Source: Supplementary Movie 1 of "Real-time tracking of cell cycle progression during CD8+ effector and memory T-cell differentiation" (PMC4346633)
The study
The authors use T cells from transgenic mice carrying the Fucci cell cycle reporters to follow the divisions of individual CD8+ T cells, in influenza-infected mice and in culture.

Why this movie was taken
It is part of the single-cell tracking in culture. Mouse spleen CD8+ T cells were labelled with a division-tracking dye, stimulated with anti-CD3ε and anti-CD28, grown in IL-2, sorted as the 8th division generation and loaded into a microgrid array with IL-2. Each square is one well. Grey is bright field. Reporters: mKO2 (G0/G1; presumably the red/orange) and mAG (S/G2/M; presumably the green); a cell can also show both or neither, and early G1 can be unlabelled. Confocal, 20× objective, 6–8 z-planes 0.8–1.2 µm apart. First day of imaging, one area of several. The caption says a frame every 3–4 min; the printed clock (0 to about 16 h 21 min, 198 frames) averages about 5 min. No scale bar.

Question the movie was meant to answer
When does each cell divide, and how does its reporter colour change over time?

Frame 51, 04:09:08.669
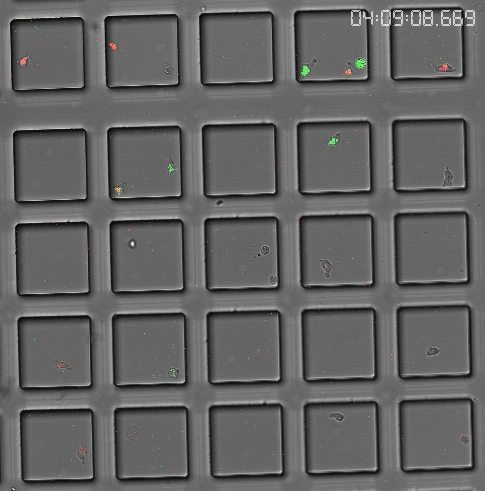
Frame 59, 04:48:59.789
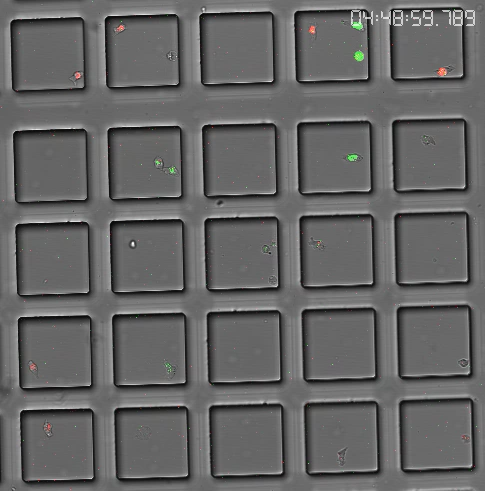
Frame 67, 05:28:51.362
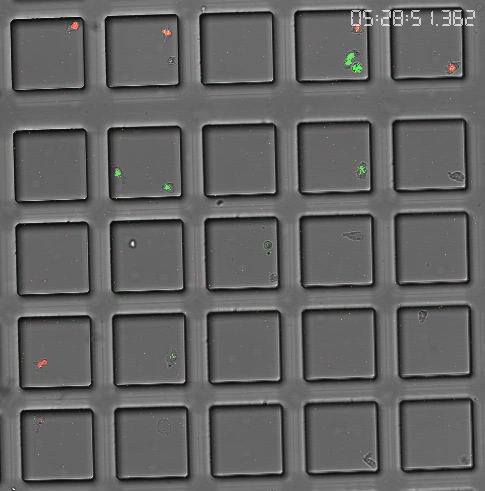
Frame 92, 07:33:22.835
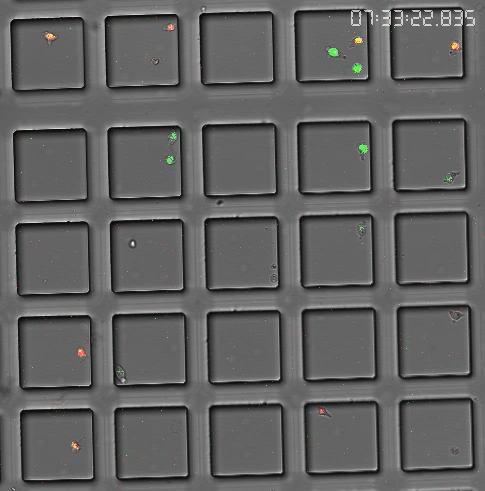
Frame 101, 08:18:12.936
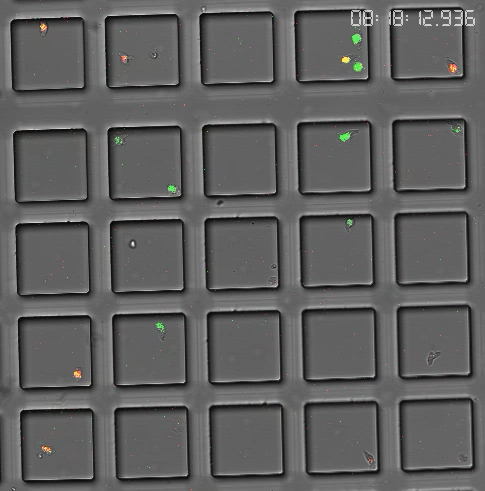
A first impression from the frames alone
One Geminin-high cell stops crawling, rounds up and holds its reporter for about 13 h without dividing. Seen: two mAG cells brighten together early on. One stays polarised and divides near 11 h 13 min. The other parks at about 3 h 15-20 min and stays small, round and bright to the end. The dying cell in the third row instead lost its weak mAG and collapsed within a few hours, so long retention is not the usual course of death in this field. Inference: APC/C never destroyed Geminin, so the cell may be arrested in G2 or mitosis with an intact membrane. Death with trapped or fixed reporter is also possible. If snapshot data were gated on mAG, such a cell would be scored as cycling.

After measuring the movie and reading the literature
A stalled green T cell is probably dying
One T cell carrying the green S/G2/M signal stopped crawling about three hours in and stayed a small, bright green ball for 13 hours without dividing; it looks more like a dying cell that kept its colour than a cell held at a checkpoint, but no viability or DNA dye was used to prove it.

What cannot be settled comes first: there is no viability or DNA dye and the green display is clipped, so death and arrest cannot be separated outright, and steady brightness is not proof of steady protein.

In a well that began with three CD8+ T cells, two brightened together in mAG, the S/G2/M reporter. One kept crawling, swelled and divided at about 11 h. The other lost its tail near 3 h, rounded by about 3 h 25 min and stayed a bright, undivided ball to the end. It was found in 157 of 157 frames, moving about 1 px per frame against 5.5-13.9 for its neighbour. The observation is confirmed, for one cell.

The arrest reading is only partly supported. Mitotic cells in five wells serve as an internal control: 5 of 5 have a larger bright-field radius (6.0-7.0 px) than the parked cell (5.0 px), though by green extent only 4 of 5. Their mAG becomes speckled and vanishes within a few frames. Two other mAG cells undivided at the end still crawl with visible cytoplasm, unlike this one. Red-positive pixels rise from 0.03 in mAG cells before rounding to 0.19-0.30 in the parked cell, which fits autofluorescence but may be bleed-through. Other round, still bodies are common in the field, and one gained red signal while stationary.

Several results go against death. There is no blebbing or fragmentation. The green area falls by a fifth, but the bright-field radius by only about 5%, barely above noise, and the outline did not collapse at rounding. The jump in green area at rounding would also fit entry into mitosis. I therefore put death or terminal failure with trapped mAG at about 60%, mitotic arrest at 20% and living checkpoint arrest at 12%. Cause is untested.

The paper does not report this cell. It tracked only wells with one starting cell and excluded wells with deaths, and its figures tie slow division to long mKO2 phases. Death in the green state and long Geminin-positive rounding are published in HeLa and U2OS; dying B lymphocytes mostly shrink, one lineage with rising fluorescence; Fucci astrocytes instead lose their colour at death. What remains new is a single example in an untreated late-generation T cell. Movie 2 is too short to test it. It is a reminder to check shape before counting an mAG-positive cell as cycling, and little more.

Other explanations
(1) Mitotic arrest, or slippage followed by death (about 20%). For: rounding; the green area jumps from about 60 to 80 px within a few frames, as at nuclear envelope breakdown; the outline persists. Against: smaller than 5 of 5 mitotic cells in bright field, no dilution or speckling of mAG, and rounding about 8 h before the neighbour that brightened with it. Timing is weak evidence: mAG was already faintly on at frame 1, so its true onset is unknown. (2) Living S/G2 checkpoint arrest (about 12%). For: mAG above threshold for 13 h, intact outline, no fragmentation. Against: no polarity or crawling, while two undivided mAG cells in r4c1 and r5c1 keep crawling; no cytoplasm visible outside the green. (3) Light damage or trapping as the cause (about 5%; phototoxicity untested; the cell drifts several px and neighbours crawl past). (4) Display artefact (about 3%): it has a bright-field edge and moves, but clipping hides true brightness.

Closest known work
Nearest: PMC3344859 (opened): Fucci HeLa and U2OS after Cdc7 depletion die while green and are scored as S/G2/M deaths. Same: death in the green state by time-lapse. Different: induced, cancer lines. PMC3899331 (opened): Fucci2 HeLa with Vpr; G2 arrest of at least 24 h, long Geminin-positive rounding, some death in S/G2 or M. Different: viral protein, HeLa. PMC3880260 (opened): tracked B lymphocytes; most dying cells shrink, and one lineage's fluorescence rose before death. Different: GFP, not Fucci. PMC4926759 (opened): Fucci astrocytes that die after S entry LOSE both reporters, which speaks against easy retention at death. Seen only in search results: PMC4202296, PMC6304118. What is left as new: one untreated late-generation mouse CD8+ T cell with the green ball kept for 13 h.

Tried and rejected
Texture-based body masks failed near walls and are not used; replaced by a sector-wise bright-field radius, which confirmed the size difference from mitosis but weakened the claim of shrinkage. True mAG decay: not measurable in a clipped overlay. Speck counts as a sign of fragmentation: inconclusive (a few specks late). The first reader's contrast with the row-3 cell: a weak test, since that cell had little mAG to start with. Duration of the mAG phase as a clock: in four wells roughly 6-9 h from visible onset to division, but onset for this cell precedes the movie. A comparison script stopped part way and was rerun. Six literature searches were run; 22 was off target. Correction to my first submission: its remark on unneeded searches was wrong, and it overstated the shrinkage.

